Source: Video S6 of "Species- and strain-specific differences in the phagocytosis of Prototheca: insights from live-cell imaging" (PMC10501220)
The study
Prototheca are non-photosynthetic algae, some of which infect cattle and humans. The authors put different species and strains together with macrophages in culture and film them to study whether, when and how the algae are taken up and processed.

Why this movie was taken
It belongs to a comparison of two P. bovis strains and two mouse macrophage types at higher time resolution. Here, wild-type immortalized bone marrow-derived macrophages (iBMDMs, from C57Bl/6 mice), activated with PMA, are challenged with P. bovis HP41, an environmental strain from a cow's feeder, at three algal cells per macrophage. Red is LysoTracker Red (LTR), which the authors use to follow early phagosome maturation; the grey image is transmitted light, and no dye is described for the algae. Single panel, ×20 objective, 37°C, one frame every 30 s for 1 h; the printed clock runs from 00:00:00 to 01:00:00 (h:min:s). Scale bar 20 µm.

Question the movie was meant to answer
What happens between the macrophages and the algal cells over the hour, and does the LTR signal change, when and where?

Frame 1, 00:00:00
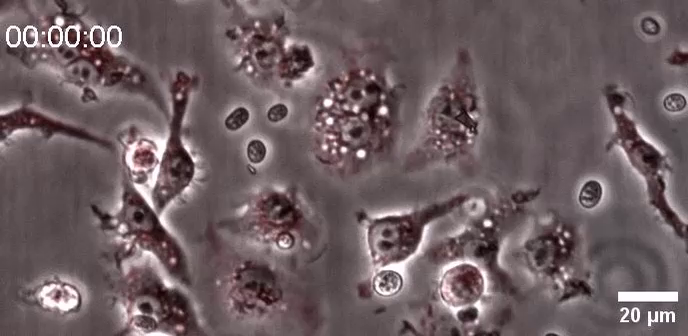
Macrophages engulf particles by binding them through surface receptors, driving actin-rich membrane around them and sealing them into a phagosome. The phagosome then normally acidifies as proton pumps arrive and it fuses with endosomes and lysosomes. LysoTracker is a weak base that gets trapped in acidic compartments, so a new LTR rim or filling around an alga would suggest a maturing phagosome, though it reports acidity and not killing. The test is whether these PMA-activated cells capture walled P. bovis cells, and whether acidification follows.

At the start, the macrophages are adherent and varied: some are stretched thin, while others are spread and full of phase-bright vacuoles, including one that appears to have two nuclei. LTR already marks their cytoplasm and perinuclear granules, the resting pool of acidic organelles. One macrophage bears a fringe of fine projections, which could be filopodia or retraction fibres.

Several oval algae lie free between the cells, granular inside and without LTR. One has internal partitions, probably daughter cells forming within the mother wall. A few round bodies touch or overlie macrophages, including a small bright one beside a spread cell in the close-up; a single frame cannot show whether these are bound or already inside. Some rounded, LTR-positive bodies are probably rounded or dying macrophages.

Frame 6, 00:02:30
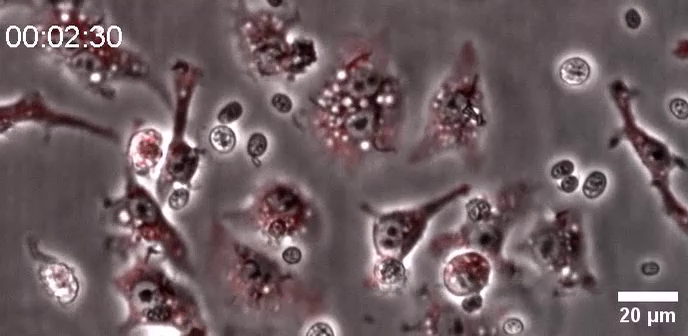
The macrophages are beginning to capture algae while more algae settle from the medium. These arrivals come into focus between and against the cells, so early encounters depend partly on sedimentation. One alga lands by the macrophage with the fringe at about 1:00 and stays against it. The fringe shortens and rearranges within successive 30 s frames, which favours active filopodia over passive retraction fibres, and the cell body rounds up; firm binding is not yet certain.

The small bright body at the edge of the spread macrophage now lies within the cell outline and has lost its bright halo, while that cell draws in its margin. This fits actin-driven engulfment within about two minutes. The alga below the two-lobed macrophage also seems to acquire a faintly LTR-positive covering, probably membrane and cytoplasm advancing around it.

No alga has a distinct LTR rim yet. The stronger LTR in the contracting macrophage could simply reflect thicker, crowded cytoplasm, so uptake appears to precede any clear acidification.

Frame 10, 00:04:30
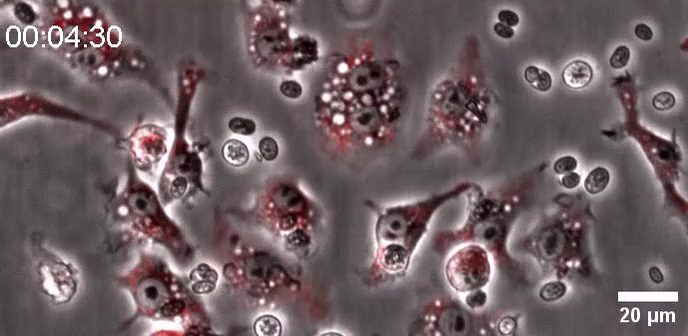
Several macrophages now complete captures, and the wrapping step takes only about a minute. The alga at the lower tip of the slender macrophage lay outside it at 2:30. By 3:00 the cell throws ruffled, finger-like projections over the alga, and by 3:30 the alga sits inside the cell outline, where it stays. This fits actin-driven protrusions closing around it, although sealing of the phagosome cannot be seen.

The two-lobed macrophage has likewise drawn its cytoplasm around its alga, and its neighbour covers another beneath a spiky ruffle. The rounded macrophage, which already appears to hold one small body, closes the gap to a second alga and begins to overlap it, so one uptake does not block another. A four-celled cluster, probably unseparated daughters, settles between macrophages without being engulfed yet.

LTR granules look sharper in many cells, including some without new cargo, so a focus shift probably contributes. The newly enclosed algae lack a clear LTR rim; the tint around the rounded cell's small body remains ambiguous.

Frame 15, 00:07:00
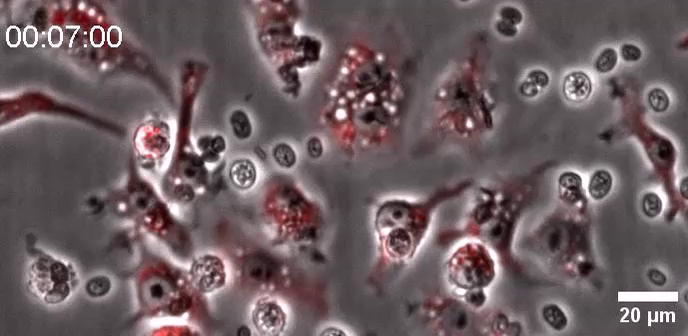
The macrophages now take on larger cargo and begin drawing captured algae inward. The four-celled cluster was smooth and sharply partitioned until 5:00. Between 5:30 and 6:00 its surface turns rough and its inner borders blur, which fits ruffles from a neighbouring macrophage spreading over it. LTR appears along one edge only, probably in the advancing cytoplasm, so it does not show an acidified phagosome.

The rounded macrophage covers its second alga with ruffles by 5:00, but the alga is still dark and at the cell's lower edge, just below the LTR granules, at 7:00; this uptake is slower than the first. Another cell, toward the top, sends dark ruffles over an alga beside it, and a spread macrophage stretches up to cover one of a small group. The slender macrophage, already carrying cargo, extends a ruffle toward a newly settled cluster. An alga below the spread macrophage shifts away without being caught, so proximity does not guarantee capture.

In the two-lobed macrophage, whose upper lobe is really its nucleus, the alga moves about 4 µm together with the cell body and ends only about 2 µm closer to the nucleus. It is therefore firmly held, which fits internalization without proving it. LTR tints a few captured algae, but none shows a convincing rim.

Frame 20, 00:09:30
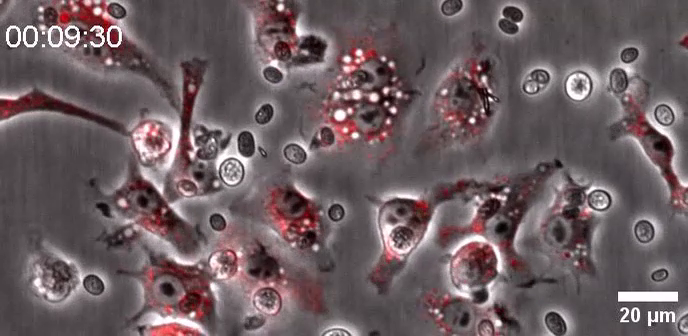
LTR now outlines several captured algae, the first credible sign of acidic compartments gathering around cargo. The four-celled cluster beside the spread macrophage, and the small oval alga low in the neighbouring slender cell, carry rim-like LTR from 8:00 to 9:30, while nearby free algae lack it. The whole field sharpens between 7:30 and 8:00, so these rims may have formed earlier. They fit phagosome acidification or docked lysosomes, though thin overlying cytoplasm remains possible.

Uptake continues. The granular macrophage shows a cup-like collar around an alga at 8:00; by 9:00 the collar has drawn back and the alga sits against its LTR granules. At the top, an alga reaching the cell edge by 8:00 lies within the outline, LTR-tinted, by 9:00–9:30. The right-hand spread macrophage draws in the alga it was covering, and its slender neighbour pushes a ruffle against another. An alga also settles onto the vacuolated macrophage, so being over a cell is not proof of uptake.

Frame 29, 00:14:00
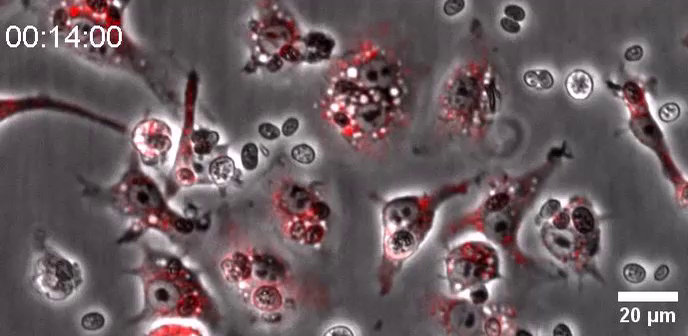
The macrophages are still capturing algae and most early cargo becomes more acidic around its edges, but one phagosome already loses its signal. In the slender macrophage, the small oval alga goes from a faint LTR rim to a stronger, fuller signal by 12:00, and the round alga beneath the cluster in the spread cell gains a clearer ring. Free algae nearby stay unlabelled, which strengthens the case for phagosome acidification, although docked lysosomes cannot be excluded. The alga in the two-lobed macrophage, held since about 4:30, still lacks a distinct rim.

The right-hand spread macrophage shows the reverse. The oval alga it covered gains LTR between 10:00 and 11:30, then fades from 12:00 and is grey by 14:00, while the small alga beside it is still labelled. Meanwhile the cell takes in a third alga between 11:30 and 12:00 and rounds up. The oval alga may have been expelled, its phagosome may have leaked, or overlying lysosomes may have moved off; lifting of the alga as the cell rounds could also contribute.

New captures remain fast. Ruffles touch the alga beside the granular macrophage by 10:30, and it lies at the cell's edge, without its halo, by 12:30, joining two LTR-rimmed algae. A left-hand macrophage wraps an isolated alga and pulls it close by 14:00, while the slender cell begins ruffling over the large partitioned alga.

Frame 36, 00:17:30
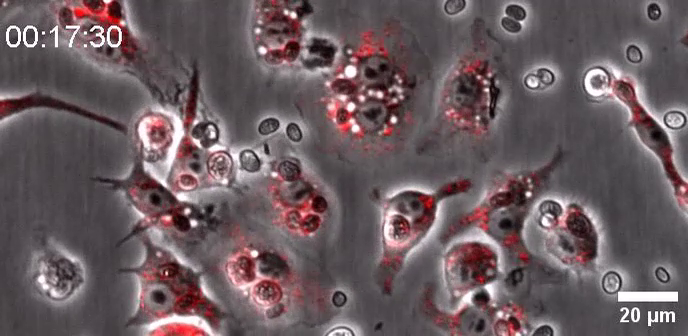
The macrophages continue to ingest algae while acidification reaches cargo that had lagged. In the two-lobed cell, LTR over the alga held since about 4:30 roughly doubles between 15:00 and 16:30 and then persists, so maturation there was probably delayed by ten minutes or more, not absent; a refocus at 15:30 sharpens the change. The large partitioned alga also loses its bright halo and gains LTR as the slender macrophage covers it, but this could be overlying cytoplasm rather than an acidified phagosome.

The granular macrophage makes another rapid capture: a free alga at 15:00 is surrounded by ruffles at 16:00 and lies against the cell's nucleus by 17:00. The elongated macrophage on the far right reaches a large alga with its ruffling tip and draws it several micrometres closer, without engulfing it. Near the two-lobed macrophage, a round, LTR-rich cell flattens and shows its nucleus, so it is a living macrophage spreading again.

Phase-bright, LTR-negative vacuoles appear beside the left-hand macrophage's ruffles and beside the alga newly taken in by the cell below it. They are probably fluid-filled macropinosomes. In the right-hand spread macrophage, a bright round body appears under the grey oval alga by 15:30, just where the small LTR-positive alga was. It is probably that alga, lifted or sitting in a roomy vacuole, with most of its LTR gone.

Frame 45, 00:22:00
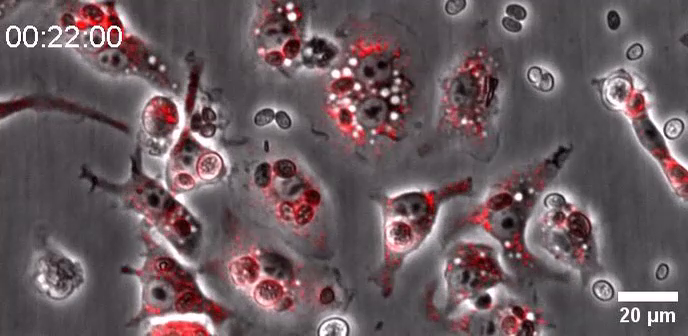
Capture and acidification now overlap closely. At the spread macrophage's thin outer edge, spiky ruffles surround a small, unlabelled alga by 20:00. The alga gains LTR by 20:30 and is drawn inward by 22:00. Because little LTR fills the cytoplasm there, rapid phagosome acidification or lysosome delivery is more likely than overlying cytoplasm, in contrast to the two-lobed cell's slow cargo.

The granular macrophage takes another alga that lay free at 17:30. Ruffles roughen its surface by 19:00, and by 20:00 it has been pulled against an alga already held. It stays LTR-negative through 22:00, so it may be unsealed or not yet acidified.

In the slender macrophage, the large partitioned alga now has a sharp, nearly continuous LTR ring, favouring a maturing phagosome over the cytoplasmic cover suggested earlier. The same cell's upper cluster shifts and spreads apart among ruffles, still unlabelled. The elongated macrophage extends a pointed membrane fringe around its large alga, apparently a slow phagocytic cup, with closure unproven.

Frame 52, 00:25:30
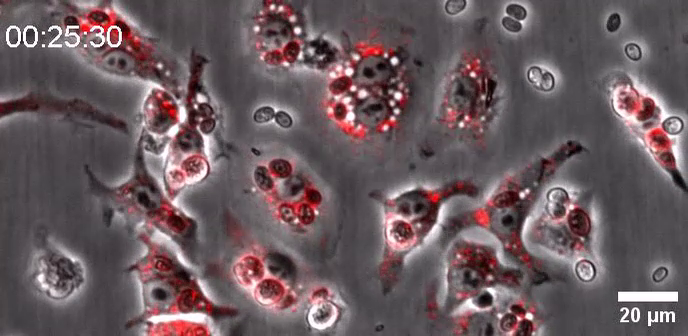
The macrophages now pull captured algae inward by shortening their own processes. The elongated macrophage draws its ruffled tip and large alga toward the body as it shortens. By 24:30 the alga has lost its bright halo and gained LTR, so the slow cup of the last note has probably engulfed it, though LTR from thickened cytoplasm could contribute. In the neighbouring cell, the right-hand spread macrophage, an alga at the tip of a thin tail is hauled about 9 µm toward the body as the tail retracts, probably through actomyosin pulling; it remains unlabelled and outside. The bottom spread macrophage likewise brings a large, still halo-bright alga against its small LTR-positive one.

The tail-retracting cell is also failing to keep cargo acidic. Its small alga, LTR-tinted again at 22:00, is mostly grey by 24:00 and stays so, like the oval alga above it, while the large alga beside them keeps its signal. By 25:30 the two grey algae look like one two-lobed, halo-edged body at the cell's upper border. Leakage, reopening of the phagosome, expulsion onto the cell surface or loss of overlying lysosomes could explain this.

The granular macrophage's latest alga now shows a faint LTR edge, suggesting maturation within minutes.

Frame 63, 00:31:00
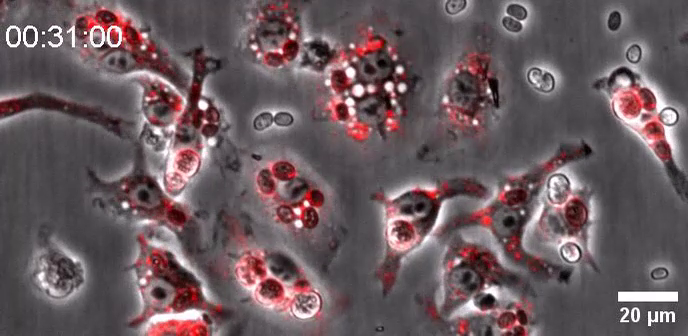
The macrophages are moving from capture to maturation, with few new algae taken and older cargo acidifying. In the bottom spread macrophage, the large halo-bright alga is drawn several micrometres inward and its LTR edge strengthens by 30:00–31:00, suggesting engulfment, though its remaining brightness leaves closure uncertain. The slender macrophage's upper cluster, unlabelled at 22:00, now carries clear LTR around its separated algae. The round, LTR-rich cell beside the slender macrophage flattens and reveals its nucleus, so it was a detached but living macrophage spreading again.

Membrane and fluid traffic continue alongside. In the binucleate macrophage, numerous small phase-bright vacuoles give way to fewer, larger ones, already evident by 27:30; fusion is probable, but swelling or focus could contribute. Their lack of LTR fits non-acidic fluid compartments. The elongated macrophage, already full of algae, raises a curled ruffle that encloses a bright, LTR-negative space by 31:00, probably a forming macropinosome.

The tail-retracting cell pulls its lower alga against its body, yet this alga stays largely unlabelled, and the two-lobed pair at its upper edge stays grey with a bright halo. Holding algae does not by itself keep them in an acidic compartment.

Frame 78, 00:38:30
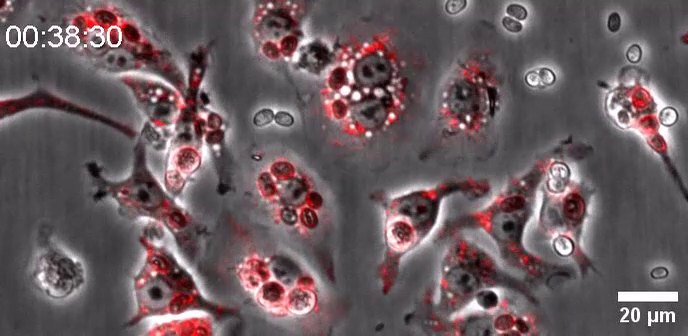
The elongated macrophage abruptly loses one acidic compartment after the large alga inside it breaks up. Until 35:00 this alga is a single body filled with LTR. At 35:30 it has become a cluster of smaller round lobes that still carry LTR; the signal then falls over the next minute and the bodies are mostly grey by 37:00, inside a swollen, bright region at the cell edge. The break-up therefore comes first and the loss of acidity follows within about 30 s. A mother cell has probably burst and released its daughter cells, a normal way for Prototheca to multiply, and this may have torn the phagosome and let protons and dye escape. Neighbouring cargo keeps its LTR, so the damage looks local, but whether the daughters lie in the phagosome, cytosol or outside is unclear. In macrophages holding Candida, stretching and rupture of the phagosome by the growing fungus likewise neutralizes it (PMC6199499).

The central granular macrophage also loses LTR from one lower alga. This signal weakens from about 34:30 and the alga is grey by 38:30, but it stays intact beside a steadily labelled neighbour, so loss of signal does not require rupture.

Maturation continues elsewhere: the bottom spread macrophage's large alga loses its halo and gains stronger LTR, supporting engulfment. The binucleate cell's large vacuoles give way to smaller ones, probably by shrinkage or fission.

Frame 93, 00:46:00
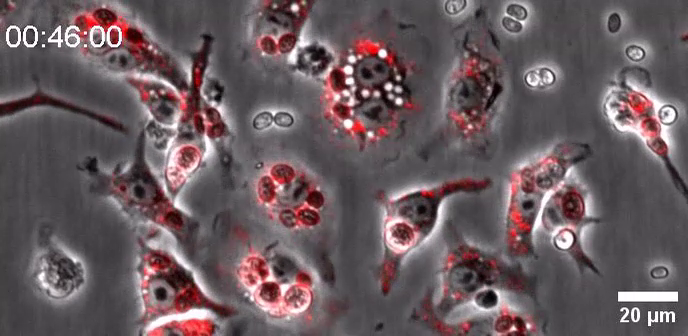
One macrophage takes over two algae that its neighbour had been carrying, then pulls in its own rear. The branched cell, already holding an LTR-positive alga, extends a process to the halo-bright, two-lobed body at the upper edge of the tail-retracting cell. This body is the pair of algae that cell captured in the first ten minutes and whose LTR had faded. By 40:00–42:00 the branched cell's cytoplasm and LTR granules surround the pair, which loses its halo by 43:00. Between 42:00 and 43:30 the opposite process collapses by more than 10 µm and the body shifts toward the cargo, probably through actomyosin contraction and loss of rear adhesion. The algae stay grey inside, with LTR only in neighbouring granules, so engulfment is likely but acidification is not established. Whether the first cell had already expelled the pair onto its surface cannot be seen; for Cryptococcus, passage between macrophages by expulsion and re-uptake is known (PMC9302974).

In the granular macrophage, the intact lower alga that had lost LTR regains most of it by about 44:00, while its neighbour stays steady. That favours a transient pH change or shifting lysosomes over permanent damage or a focus effect. The ruptured alga's daughters remain largely unlabelled. The tail-retracting cell's bound alga stays halo-bright, so contact lasting over 15 minutes has not brought uptake.

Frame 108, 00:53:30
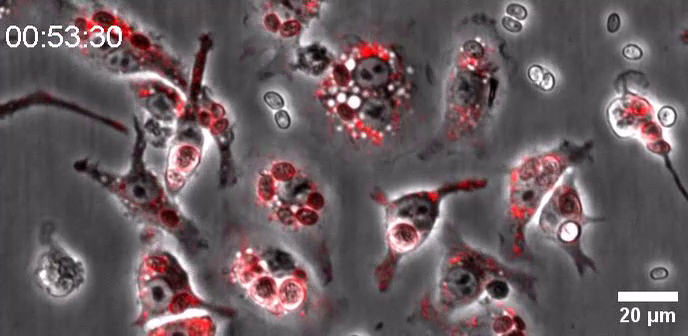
A spread macrophage makes a late capture, so phagocytic capacity persists even as most cells hold steady. The alga above the macrophage with the dark slit is still free at 48:30. Ruffles surround it by 50:00, and by 53:30 it has been drawn roughly 10 µm toward the nucleus, probably by actin closing around it and then pulling it inward. LTR granules lie against its inner side while the alga stays grey, which fits lysosomes approaching a phagosome not yet acidified; sealing cannot be seen.

In the branched cell, the two algae taken over from its neighbour, grey at 46:00, now show some LTR around them, suggesting that they are held in a newly acidifying compartment, though shifting granules could contribute.

The binucleate macrophage again forms a few larger LTR-negative vacuoles among many small ones, consistent with continuing fusion and fission. The granular macrophage's cargo stays labelled and intact, with no sign of digestion. The free central pair merely swivels, untouched, while the tail-retracting cell's bound alga remains halo-bright.

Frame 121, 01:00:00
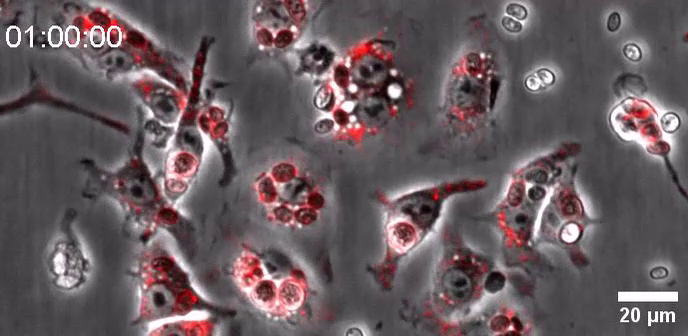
The macrophages are still capturing algae at the end of the hour, and acidic cargo can still lose its LTR abruptly. In the branched cell, the two algae taken over from its neighbour are clearly separate and LTR-rimmed by 54:30. The rims dim slightly from 58:00 and both vanish together between 58:30 and 59:00, within one 30 s frame, leaving round grey algae with intact outlines. A third alga beside them and the cell's granules stay labelled, so this is not focus or bleaching. Simultaneous loss fits the rupture or opening of one compartment shared by both algae, or of two that connect. No algal break-up accompanies it, unlike in the elongated macrophage.

The binucleate macrophage takes hold of the formerly untouched central pair: the near alga reaches its edge and loses its halo by 57:00, then its partner is drawn in and both lie along the margin by 58:30–59:00. The steady approach suggests pulling by thin, barely visible protrusions, though drift may have helped. Both remain LTR-negative, so engulfment is unproven.

The slit-bearing macrophage's late alga gains LTR steadily up to 1:00:00, supporting acidification within about ten minutes of capture. The tail-retracting cell's bound alga remains halo-bright. Uptake is therefore efficient, but acidification is uneven and reversible, and most cargo looks intact.

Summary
Macrophages bind algae, push actin-rich membrane around them, seal them into phagosomes and acidify these by recruiting proton pumps and fusing with lysosomes. Here, algae settle from the medium and macrophages begin capturing them within minutes: by 3:30 ruffles have closed over one alga in about a minute. Several captured algae are then hauled toward the cell body as processes shorten, and many macrophages take several in succession; the granular cell ends with a ring of them around its nucleus. Two rounded, LTR-rich macrophages spread again, so they were alive.

LTR marks only granules and cytoplasm at first. Credible rims around algae appear between 8:00 and 9:30 and strengthen to 22:00, but timing varies: one alga gains LTR within minutes of capture, while the two-lobed cell's alga needs ten minutes or more. Loss begins early: in the right-hand spread (later tail-retracting) cell an alga labelled at 11:30 is grey by 14:00. Later losses follow the break-up of an alga (35:30–37:00) or strike intact algae. Capture slows by 31:00 but continues to the end. Most ingested algae keep their outlines, with no visible digestion.

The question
The movie answers uptake and LTR change clearly for these cells, but only partly for phagosome fate. Between 0:00 and 22:00 the macrophages go from nearly cargo-free to carrying several algae. LTR appears around ingested algae, from about 8:00–9:30, and strengthens by 22:00; free algae stay unlabelled in the same frames. The signal is uneven and reversible: at 38:30 one intact alga in the granular cell is grey among labelled neighbours, and by 44:00 it is labelled again. Sealing, true pH and algal killing cannot be read from this view, and overlying cytoplasm or focus may affect individual rims. One field cannot compare strains or macrophage types.

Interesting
1. Two algae captured early by the tail-retracting cell lose their LTR, regain a halo at its edge, and are taken up by the branched cell at 40:00–43:00, where they become labelled again. This could be expulsion followed by re-uptake, or direct transfer between macrophages, both described for Cryptococcus (PMC9302974, PMC1988836). The change of host is fairly sure; whether the pair was ever fully sealed in the first cell, or expelled, is not. Outside-only wall staining with membrane markers in confocal stacks would test it.

2. Acidity can vanish abruptly. In the elongated macrophage on the far right, an LTR-filled alga breaks into lobes at 35:30 and its LTR falls over the next minute; in the branched cell the two intact algae lose LTR together within 30 s at 58:30–59:00. Daughter release is probable in the first case only; phagosome rupture is a guess in both. Galectin-3 and ESCRT reporters with labelled algal walls would show it.

3. An intact alga in the granular macrophage fades from about 34:30, is grey by 38:30 and regains most of its LTR by 44:00 beside a steady neighbour. Its phagosome may leak and be repaired, pause pumping, or lose and regain neighbouring lysosomes. The change is fairly sure, the cause is not. Ratiometric pH imaging would separate these.

